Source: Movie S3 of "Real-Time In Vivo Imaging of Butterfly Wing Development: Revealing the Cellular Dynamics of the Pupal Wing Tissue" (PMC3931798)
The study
The authors lift the pupal forewing of the blue pansy butterfly, Junonia orithya, soon after pupation to expose the hindwing, then film the living wing tissue with several optical systems as it develops.

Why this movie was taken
It is part of the basic description of normal pupal wing development at the scale of one wing compartment. The hindwing was exposed within 0.5 h of pupation and laid on a cover glass. No dye or transgene is used: green is natural autofluorescence (488 nm excitation, 520/25 nm emission), taken with a confocal microscope and a 10 s exposure. Single panel, centred on compartment CuA1; the two long lines running down the frame mark the veins, with their major tracheae, that bound it. Images were taken every 1 min, but only about one every 20 min is shown; the printed clock (h:min:s) runs from 0 to about 99 h 40 min. Scale bar 400 µm; the bar at right is the intensity scale.

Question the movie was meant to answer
What can be seen in the living hindwing tissue by autofluorescence, and how, if at all, do its structures, brightness and dimensions change over time after pupation?

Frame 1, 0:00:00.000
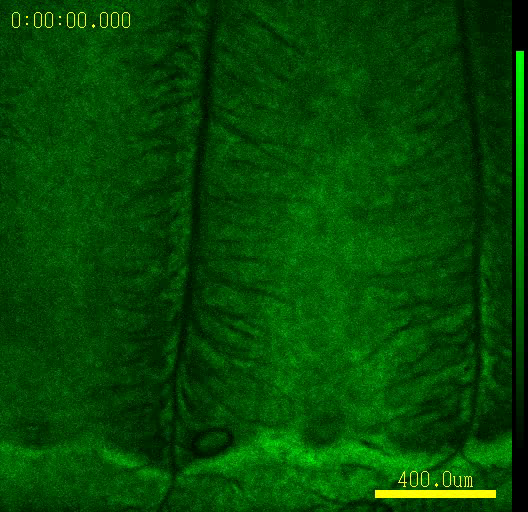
The pupal hindwing is a flat sac of two epithelial sheets, with hemolymph and air-filled tracheae between them. The epithelial cells will become scale, socket and ordinary wing cells, and they depend on hemolymph for nutrients and on tracheae for oxygen. With no label, the signal is the tissue's own fluorescence, probably from flavins and other metabolites in cells and hemolymph, with some from cuticle. The movie therefore tests whether four days of growth and differentiation alter tissue structure, size and endogenous fluorescence.

At the start, the compartment's oxygen supply is already laid out. The two bounding tracheae run as continuous, non-fluorescent tubes along the veins, presumably because they hold gas. Fine side branches, probably tracheole bundles, leave both in comb-like rows and reach toward the compartment's middle, where the tissue is more evenly fluorescent and few branches can be resolved. Toward the distal margin, a brighter scalloped band crosses the wing and the tracheae fork near it. This is probably the bordering lacuna, a hemolymph channel that in other Lepidoptera separates the future adult wing from peripheral tissue that later dies. Just inside it, on the midlines of CuA1 and its neighbour, sit dim round spots about 130–150 µm wide, in CuA1 about a quarter dimmer than their surroundings. They could be organisers of marginal pattern, which in this species lie in hollows of the dorsal hindwing (PMC5240560). Individual epithelial cells and scales cannot be made out, as expected of a wing this soon after pupation.

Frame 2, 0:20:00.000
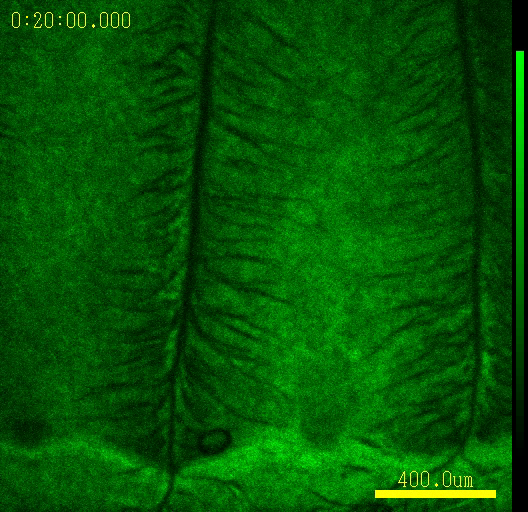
The wing's air-supply layout stays the same over these 20 minutes, but its side branches become easier to see. Beside both bounding tracheae, the same comb-like rows stand out more sharply against slightly brighter tissue, with no clear new branches or displacement of the main tubes. Existing tracheoles may be filling with gas, since liquid is withdrawn from newly functional insect tracheoles. Equally, the soft, newly exposed wing may be flattening against the glass and coming into better focus, which would also explain the brightening. Growth of whole new rows is unlikely this fast.

Near the marginal band, the closed ring next to one trachea shrinks and rounds up, from about 140 to 100 µm long. It is probably a trapped bubble being resorbed and drawn round by surface tension, not a wing cell or eyespot. A dim patch at the compartment midline extends proximally, perhaps where tissue contact or hemolymph distribution is changing. Wing dimensions have not measurably changed.

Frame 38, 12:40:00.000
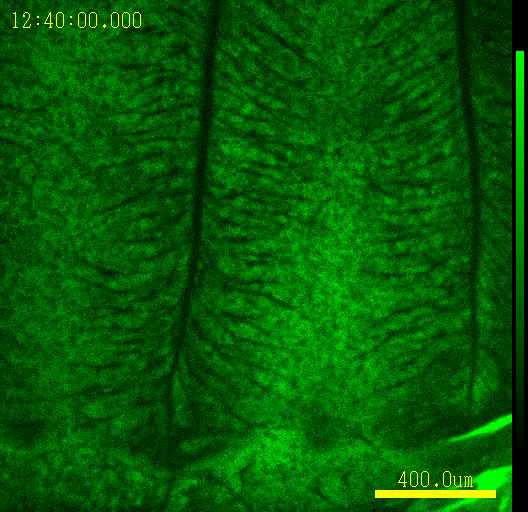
The compartment's fine air supply now looks denser and reaches further. Beside both bounding tracheae, the comb-like rows have more, closer-set branches, some extending well toward the midline; most of the contrast gain comes in the first five hours, while the tissue brightens by roughly 30%. That pace fits gas filling or closer contact with the glass at least as well as tracheole extension. Whichever applies, dense branching shortens oxygen's path to epithelial cells preparing to divide and differentiate.

Between about 3:00 and 6:20, sharply bounded bright patches 100–200 µm across appear around the distal end of one trachea, beside the other and in the peripheral tissue, then fade. They are probably places where the wing surface briefly lay differently against cuticle or glass; dense groups of hemocytes are possible.

The tissue between branches turns mottled, in patches roughly 20 µm across. Near the midline this pattern changes over a couple of hours while the branches stay put, so moving hemocytes may contribute. The main tracheae keep their spacing within 2%.

Distally, the closed ring vanishes by 1:40, supporting a resorbed bubble. The bordering band and the tracheae crossing it fade, probably through a change in depth; peripheral cell death is not shown. Bright streaks brightening near the margin are probably folded cuticle.

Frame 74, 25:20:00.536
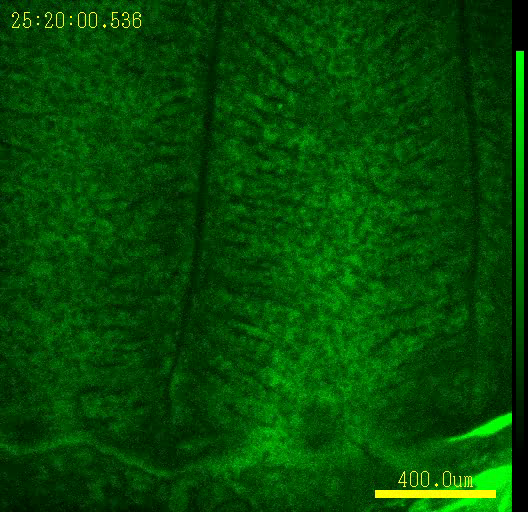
The wing epithelium is probably thickening or pulling away from the pupal cuticle, so the film now samples a different layer. Over 12 hours both bounding tracheae fade, the distal one-third of one nearly disappearing, and the long side branches break into short segments. The tissue dims gradually by nearly 20% while the presumed cuticle streaks stay bright, which argues against simple lamp loss; bleaching or a fall in flavin fluorescence remains possible. Continuous tracheole lengthening is not supported, so the earlier impression of new branching may partly reflect depth.

The midline mottle gains contrast without becoming much coarser, at roughly 20 µm per patch. It also turns over faster: successive frames, 20 minutes apart, now resemble each other much less at the midline, whereas the side branches stay in place. Wandering hemocytes between the two epithelial sheets would do this, although small changes in sampled depth may add to it. Scale precursors arise around this age in other butterflies, but none is resolved here.

Near the margin, a thin scalloped line sharpens where the bordering band had faded, so that boundary persisted. Tissue beyond it darkens, perhaps starting to degenerate, though no cell death is visible. The tracheae stay about 920 µm apart at mid-length and 815–850 µm toward the wing base, so the compartment has not widened.

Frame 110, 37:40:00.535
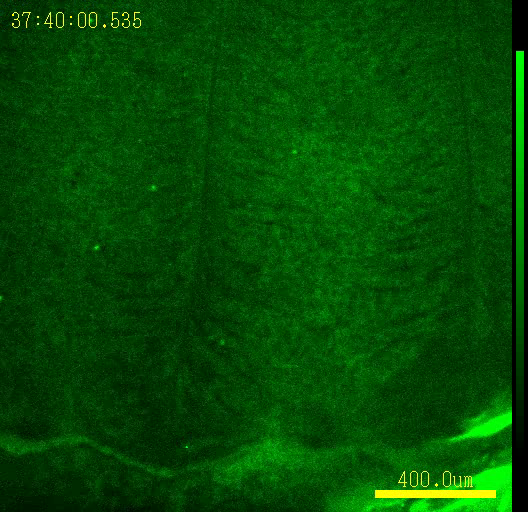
The wing epithelium continues to lift away from the imaged layer or thicken, probably as it separates from the pupal cuticle and its cells grow taller. The midline mottle holds until about 31 h, then smooths out progressively. By then its pattern is largely replaced within 20 minutes, so moving hemocytes are plausible, and they may now be leaving this part of the wing or lying out of depth. The tissue dims only until about 35 h and then recovers slightly, so steady bleaching does not explain it.

The bounding tracheae fade along their whole length, but neither they nor the scalloped boundary moves much, so the compartment roughly keeps its width. Side branches survive only as sparse dark arcs, mainly in the middle of the compartment. Their apparent loss need not mean tracheal regression. The scalloped line and cuticle streaks brighten and blur, so uniform lamp loss is also unlikely.

From about 33 h, bright spots roughly 10–20 µm across become several times more numerous. About half are still nearly in place after 20 minutes and fewer after an hour, while others appear or vanish. They could be hemocytes, which travel through this species' wing lacunae (PMC11856899), or shed cell debris; no track distinguishes them. Scale cells remain unresolved.

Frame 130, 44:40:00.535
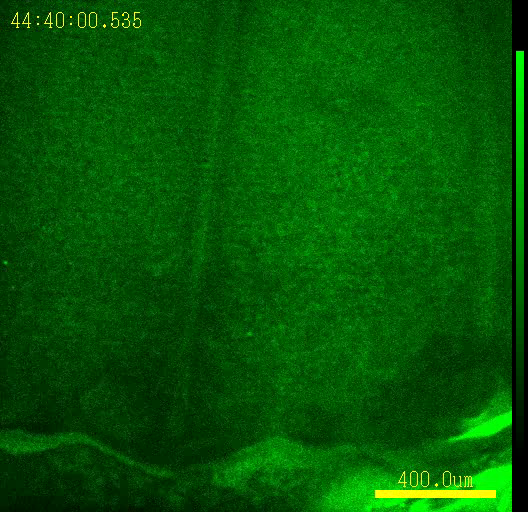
The wing's tracheal layer probably passes out of the sampled depth, progressively from the wing base toward the margin. The remaining side branches disappear first proximally, by about 40–41 h. They last longest around the distal end of one bounding trachea and are nearly gone by 43:40. Such a sequence could reflect the epithelium separating from pupal cuticle or the wing tilting; synchronous tracheal regression fits less well.

Both veins reverse contrast: the dark tracheal lines give way to faint pale strips, one with dark edges, probably the vein wall or another layer. Between 44:20 and 44:40 both strips jump the same way, about 25–40 µm away from the neighbouring compartment. That is too fast for growth; the blade probably slid or began to contract.

From about 39 h a dim patch roughly 250 µm wide emerges on the midline of CuA1, about 1.1 mm from the margin. It could be the hollow of the prospective eyespot, since such indentations measure 200–300 µm on this species' forewing (PMC5240560), but nothing here proves it.

The tissue brightens by about 15%, which weakens bleaching as the main explanation. Beyond the persistent scalloped boundary, a mid-compartment patch gains a sharper arched edge. Bright spots stay about as common; one near a trachea shifts only tens of micrometres over hours, suggesting an adherent hemocyte or debris. Scales remain unresolved.

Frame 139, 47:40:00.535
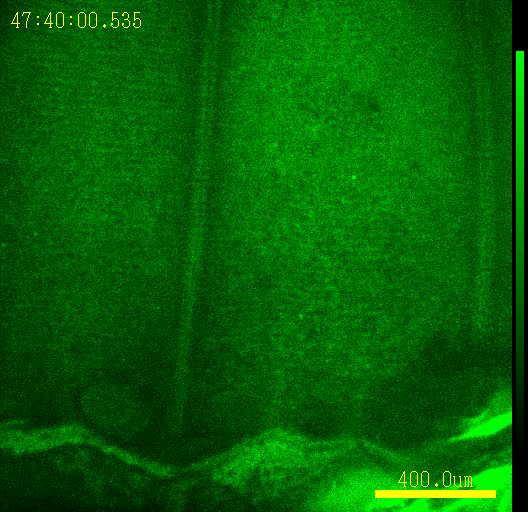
The wing blade makes its first large reversible movements, probably contraction pulses. Both vein strips return by 45:00 from the shift at 44:40. At 46:00 the blade blurs and the strips swing away from the neighbouring compartment, by up to roughly 85 µm in places, and by 46:20 they are back, while the marginal boundary stays put. A smaller swing follows at 47:40. Such quick, reversible shifts are not growth. In another butterfly the wing contracts one to five times an hour between about 14 and 71 h after pupation (PMC8320941), so frames 20 minutes apart catch only stray moments of the cycle.

The epithelium brightens gradually by about 20%, mostly between the veins, which further weakens bleaching. Pale strips with dark flanks sharpen along both veins, so vein walls or another wing layer are probably entering the sampled depth; rising metabolic fluorescence could contribute.

Faint transverse striping appears in both compartments at a spacing of about 27 µm. Scale-precursor rows lie across the veins in other butterflies, and this is a plausible row spacing, but the contrast is still too weak to establish rows.

Distally, the scalloped boundary becomes more continuous, supporting a persistent margin. Bright spots still come and go, consistent with hemocytes or debris.

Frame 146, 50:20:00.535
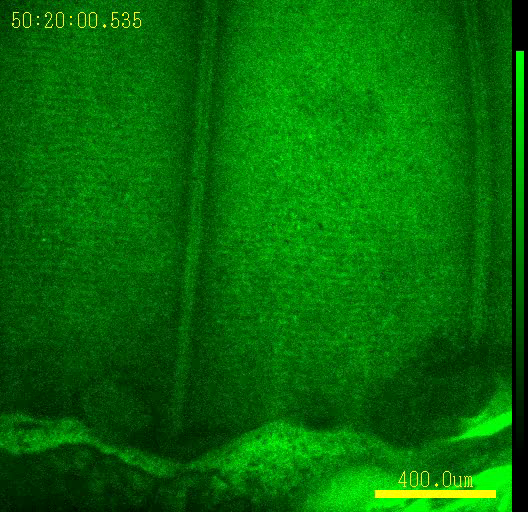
The wing epithelium is probably organising scale precursors into transverse rows. By 49:20, fine bands spaced about 26 µm apart cross both the central and neighbouring compartments, strongest in the neighbour at 50:20, and they persist. They vanish at 49:00, when the wing blade blurs, and return with it. This makes scan noise unlikely as their main source. Rows at about two days fit other butterflies; in a lycaenid, epithelial cells align from as early as 18 h (PMC8320941). Single scale cells remain unresolved.

At 49:00 both vein strips are displaced away from the neighbouring compartment, the nearer by about 60–100 µm and the other by about 40 µm, so CuA1 briefly narrows. The marginal boundary stays fairly sharp. By 49:20 both strips are back. The wing blade therefore probably moved sideways and in depth, in another contraction pulse, rather than grew.

The blade otherwise brightens gradually, through better focus or rising endogenous fluorescence, without measurable widening. The marginal band becomes fuller and more granular, perhaps as peripheral tissue reorganises; cell death is not shown.

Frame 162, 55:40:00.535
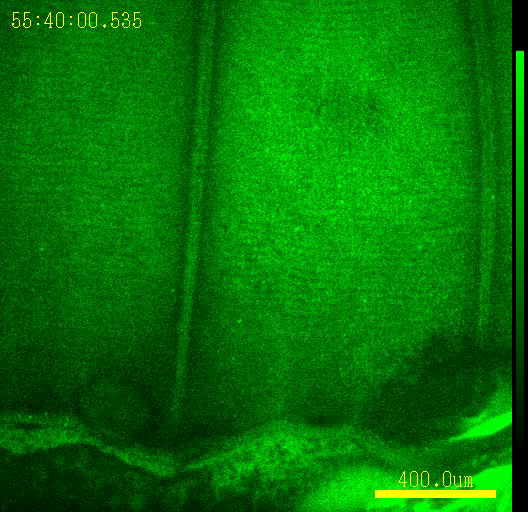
The wing blade is probably holding its row-based architecture while its scale-forming cells differentiate, with no large rearrangement in these five hours. Fine transverse bands persist at the same spacing of about 26 µm in both compartments, although their contrast falls by roughly half. That supports a stable row pattern, but the lower contrast could mean a small change in sampled depth. The central epithelium brightens slightly, through metabolic fluorescence or focus.

At 53:40 the blade shifts briefly: the bands all but vanish and both vein strips move inward by about 20–35 µm, then return by 54:00. This is probably another contraction pulse that narrows CuA1 for a moment. Otherwise the vein strips wander by about 10–20 µm, so growth in width is not established.

The band at the margin develops more dark gaps, and near one vein it thins and splits into strands, fitting separation or early breakdown of peripheral tissue outside the future adult wing; no dying cell is visible. Just inside it, a dim rounded area about 250 µm across gains a clearer rim, perhaps a pocket where tissue has lifted. The dim midline patch about 1.1 mm from the margin deepens slightly. Its place resembles that of a ring-shaped mark seen in bright-field film of this compartment, about one vein-spacing from the margin, so a prospective eyespot is plausible but unproven.

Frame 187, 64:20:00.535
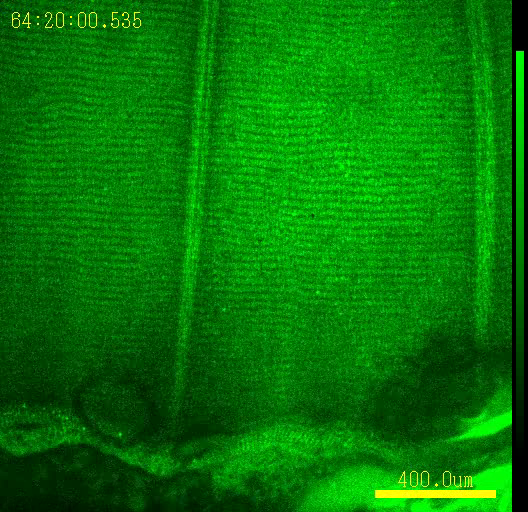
The scale-forming cells now stand out in ordered rows, probably because they are enlarging and sending out scale buds, as they do around this age in other butterflies. The rows sharpen gradually: first beside one vein by about 57 h, then across both compartments by 60:20, and strongly from about 61:40. They bend and undulate, ruling out scan noise, and look beaded, perhaps individual scale cells or buds. A shift in sampled depth could also sharpen them.

Row spacing is about 27 µm, close to that of the faint bands seen from about two days, so the same rows are probably gaining contrast rather than new ones forming. At 60:00 the rows weaken and one vein shifts about 35–45 µm into the compartment, then both recover by 60:20, as in a contraction pulse. The compartment has not widened, so the rows did not spread by growth in width. The dim midline patch fades as the rows pass through it.

Both vein strips brighten and split into parallel lines, probably vein walls and the trachea inside. The gaps in the marginal band become hard to see, and it develops fine cross-striations and dots, suggesting fringe-scale precursors; this weakens a reading of breakdown there.

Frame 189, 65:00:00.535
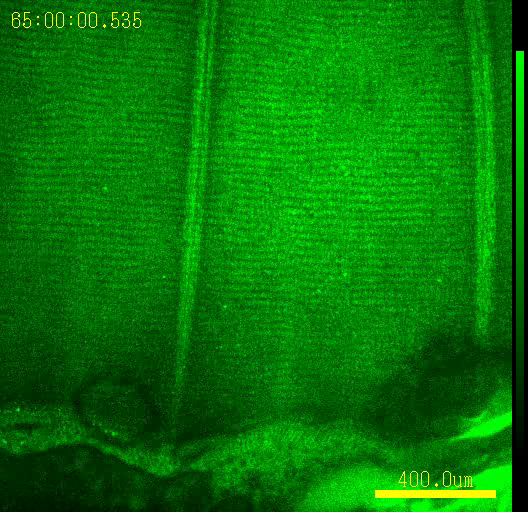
The pupal wing probably makes a brief movement, perhaps a contraction pulse like those suspected at 49:00 and 60:00, and then relaxes. At 64:40 the scale-cell rows vanish across both compartments and each vein loses its inner lines. By 65:00 both have returned in almost the same places, slightly fainter, so the scale-forming cells did not regress and rebuild. One vein strip shifts about 45–55 µm toward the compartment and the other only 15–20 µm the same way as it, toward the middle, then both return. That could be real, reversible narrowing, or another wing layer passing through the sampled depth; either rules out growth. Such pulses might help move hemolymph, but frames 20 minutes apart cannot show their rhythm.

The same shift brings the marginal tissue into view as a bright, broad sheet pitted with dark gaps, some still visible at 65:00. The gaps had therefore only gone out of depth, so tissue loosening or breakdown there remains possible.

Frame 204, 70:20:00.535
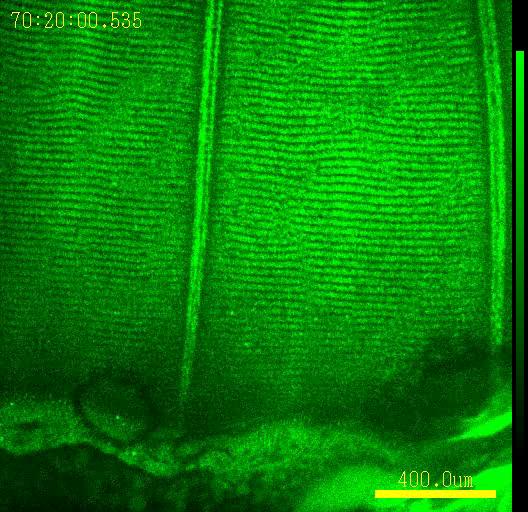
The scale-forming cells are probably enlarging and extending their flattened buds, so the row pattern becomes the dominant structure of the wing blade. After a faint phase until about 65:40, rows sharpen first beside one vein by 67:00. They run across the compartment by 68:00 to 68:40, then strengthen in the neighbouring compartment and further toward the margin, though the most distal tissue remains poorly resolved. Spacing stays near 27 µm, so existing rows are gaining contrast rather than multiplying. Growing cytoplasm or early scale cuticle could raise their autofluorescence, but better focus must contribute, because both veins also sharpen into paired lines around a darker core, perhaps vein walls around the lumen or trachea.

This build-up is interrupted once. At 67:40 the rows fade, most in the neighbouring compartment, and the marginal tissue again fills out as a bright sheet; by 68:00 the rows are back and stronger. This probably reflects another pulse-like shift, with the veins displaced by only about 15–25 µm.

Some rows bend, fork or end against neighbours, suggesting alignment is established locally. Over the interval both veins drift the same way by roughly 20–50 µm while the marginal boundary stays put, so the blade probably slid or relaxed. The slight apparent widening, about 2–3%, is within earlier wander. Dark gaps persist in the marginal band.

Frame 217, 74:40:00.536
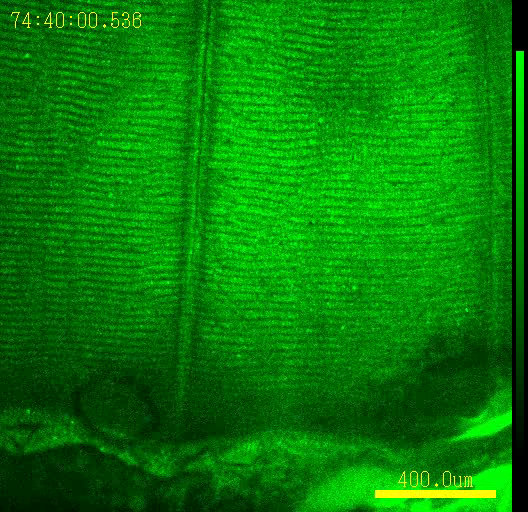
The scale buds are probably broadening and starting to overlap, though the sampled depth is also changing. Row contrast stays high until about 73:00. The dark gaps between rows then narrow and blur, first beside one bounding vein and then across much of the compartment, and by 74:40 row contrast has fallen steeply, while the rows keep nearly the same spacing, 27–28 µm. Flattening scales would close such gaps without adding rows. Rows also become easier to follow distally and in the neighbouring compartment.

Over the same hours both veins lose their bright paired lines. One fades first, and both leave mostly dark tracks with thin pale lines. Vein regression is unlikely; scale growth may be lifting a new layer into the sampled depth, so loss of row contrast does not mean loss of scale cells.

A dim patch returns on the midline, a little over 1.1 mm from the margin, near the one that had faded. A lasting local difference in tissue height is possible, perhaps at the prospective eyespot, but unproven. Both veins shift about 15–25 µm together without widening, and the marginal band persists, apart from a brief widening of its dark gaps at 72:20.

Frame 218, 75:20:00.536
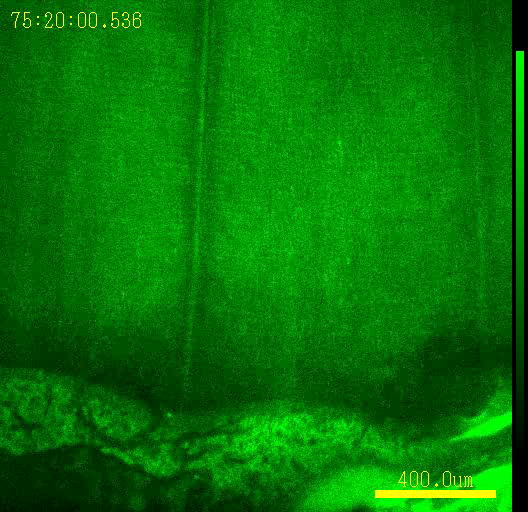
The wing blade probably moves again relative to the overlying cuticle, perhaps in another contraction pulse like the one suspected at 64:40. Within 40 minutes the scale-cell rows vanish across both compartments, too fast and too uniform for scale regression or bud overlap. The cuticle streaks beyond the margin stay fixed and bright, so a shift of tissue fits better than a refocus of the whole field. One bounding vein moves roughly 45–50 µm toward the compartment and the other barely moves. This could be slight narrowing or a different layer in view, as before.

The marginal tissue comes into view as a bright, granular sheet cut by dark clefts, reaching about 100 µm further proximally while its outer edge holds. It fills much of the rounded area I took for a pocket, as if tissue were pressed or drawn into that space, perhaps by displaced hemolymph. The midline dim patch disappears with the rows, so it depends on depth and is weaker evidence for an eyespot. Whether the blade returns is not yet shown.

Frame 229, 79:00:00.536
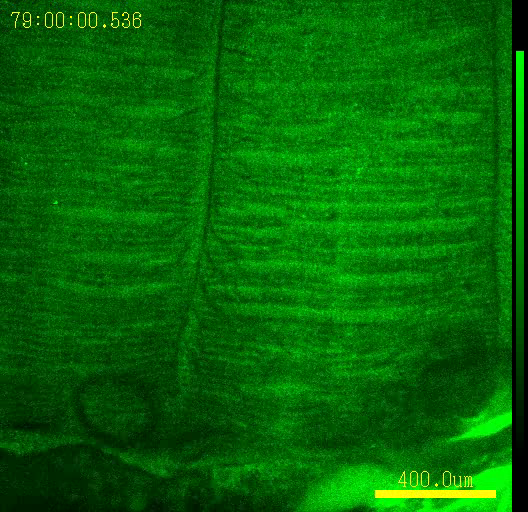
The wing blade returns, so its scale-forming cells survived the movement, and the epithelium then probably begins to buckle into shallow transverse folds. From 75:40 fine, beaded rows again fill both compartments, about 29 µm apart and with less contrast than before. The vein that had moved into the compartment springs back by about 45 µm within the same 20 minutes. From about 77:00 broader bands, roughly 60–90 µm apart, emerge over the rows and strengthen until 79:00. Fine rows persist between the bands, so these are not simply larger scales. Growth of cells confined beneath fixed cuticle could cause folding, and in other Lepidoptera pleats store area for adult wing expansion. Groups of overlapping scales crossing the sampled depth remain an alternative.

After the spring-back both veins drift only about 10–25 µm, the same way and without clear widening. Dark lines return along them, and curved side branches appear distally beside one vein, probably air-filled tracheae re-entering the sampled depth rather than growing anew.

The marginal sheet withdraws by 76:00, re-exposing the rounded pocket; this supports reversible displacement. It later thins and dims, through depth or tissue loss.

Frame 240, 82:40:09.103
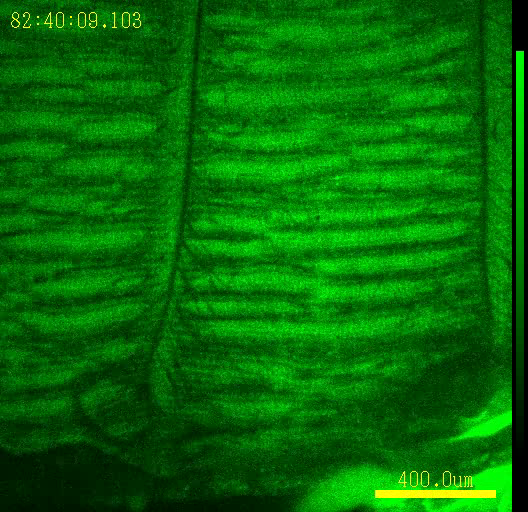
The wing epithelium is probably buckling more strongly as its area outgrows the fixed pupal cuticle. The broad bands gain contrast and spread proximally, distally and through the neighbouring compartment, but keep their spacing of roughly 60–90 µm, so existing folds seem to deepen. Most stop at the veins, and several are offset at the midline, suggesting that veins and perhaps a midline structure pin each fold. The same bands reappear after each displaced frame, which makes random scale overlap less likely.

In those frames, at 79:40, 81:00 and 82:20, the fine rows and tracheae disappear, the folds stay strong, and the vein beside the neighbouring compartment lies roughly 55–85 µm toward CuA1 before returning, fitting repeated contraction pulses. Between pulses, this vein moves steadily about 80–90 µm away from the compartment's middle, while the other moves the same way by only 30–45 µm. The compartment is therefore about 4–6% wider, the first sustained widening here; tissue growth, relaxation or flattening could each produce it.

The bands and vein tip also move about 45–60 µm toward the margin. The blade now crowds the rounded pocket, deforming its near side, while the old marginal band fades, through covering, depth or breakdown.

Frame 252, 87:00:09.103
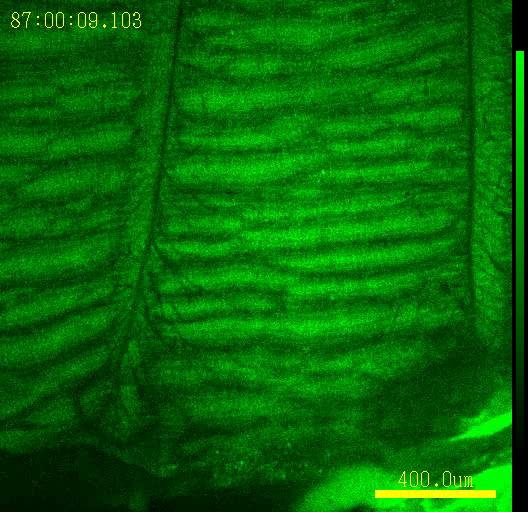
The wing blade keeps shifting in pulses, perhaps contracting and relaxing, while its folds persist and the compartment slowly widens. The vein beside the neighbouring compartment swings toward CuA1 and back, clearly at 85:00 and 86:20, by about 25–75 µm, and the other vein swings less. Width in any single frame is therefore unreliable. In the frames between pulses, however, the trend is steady: the nearer vein moves about 75–95 µm toward the neighbouring compartment and the other about 40–50 µm the same way, adding roughly 3–4% to the compartment's width. This supports sustained widening as well as sliding of the blade. In other butterflies the wing epithelium likewise expands during the stage of slow contractions (PMC6237780).

The folds in CuA1 keep their positions and number. Those in the neighbouring compartment tilt, slide distally and blend into fewer, broader bands, probably as that tissue is crowded and sheared. The vein tip also pushes into the rounded pocket and narrows it, while the presumed cuticle stays fixed.

Dark oblique branches gradually fan out from the distal vein, probably tracheae entering the sampled depth or filling with gas. Bright specks near the margin from about 85:00 may be hemocytes or tissue debris.

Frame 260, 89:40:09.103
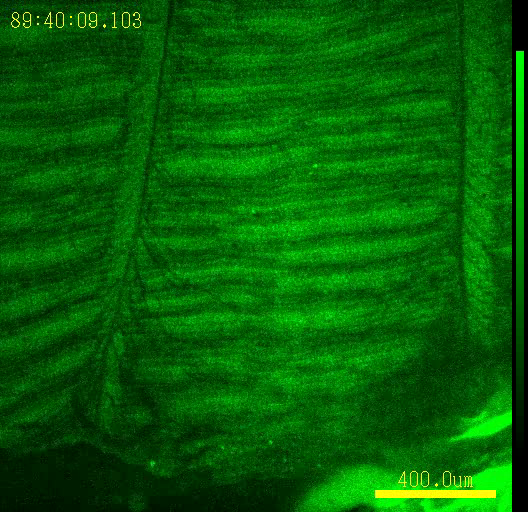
The wing blade goes through another brief pulse-like shift, and then its folds probably relax slightly or tilt out of the sampled depth. At 87:20 the folds look smooth and strongly contrasted, the vein beside the neighbouring compartment lies very roughly 80 µm toward CuA1, and the fine tracheae vanish. By 88:00 all of this has reversed. A smaller swing follows at 88:40.

The tissue then dims gradually and fold contrast falls, while fine rows of probable scale cells reappear between the folds, clearest by 89:20–89:40. The same folds, offset at the midline, persist with little change in spacing, so they are not being remodelled. This supports folds and scale rows being separate structures seen at different depths.

Both veins end about 30–45 µm toward the neighbouring compartment and the folds about 15–20 µm more proximal, without clear widening. A bright midline speck, absent only at 87:20, moves with the folds, so it is probably an adherent hemocyte or debris rather than a circulating cell.

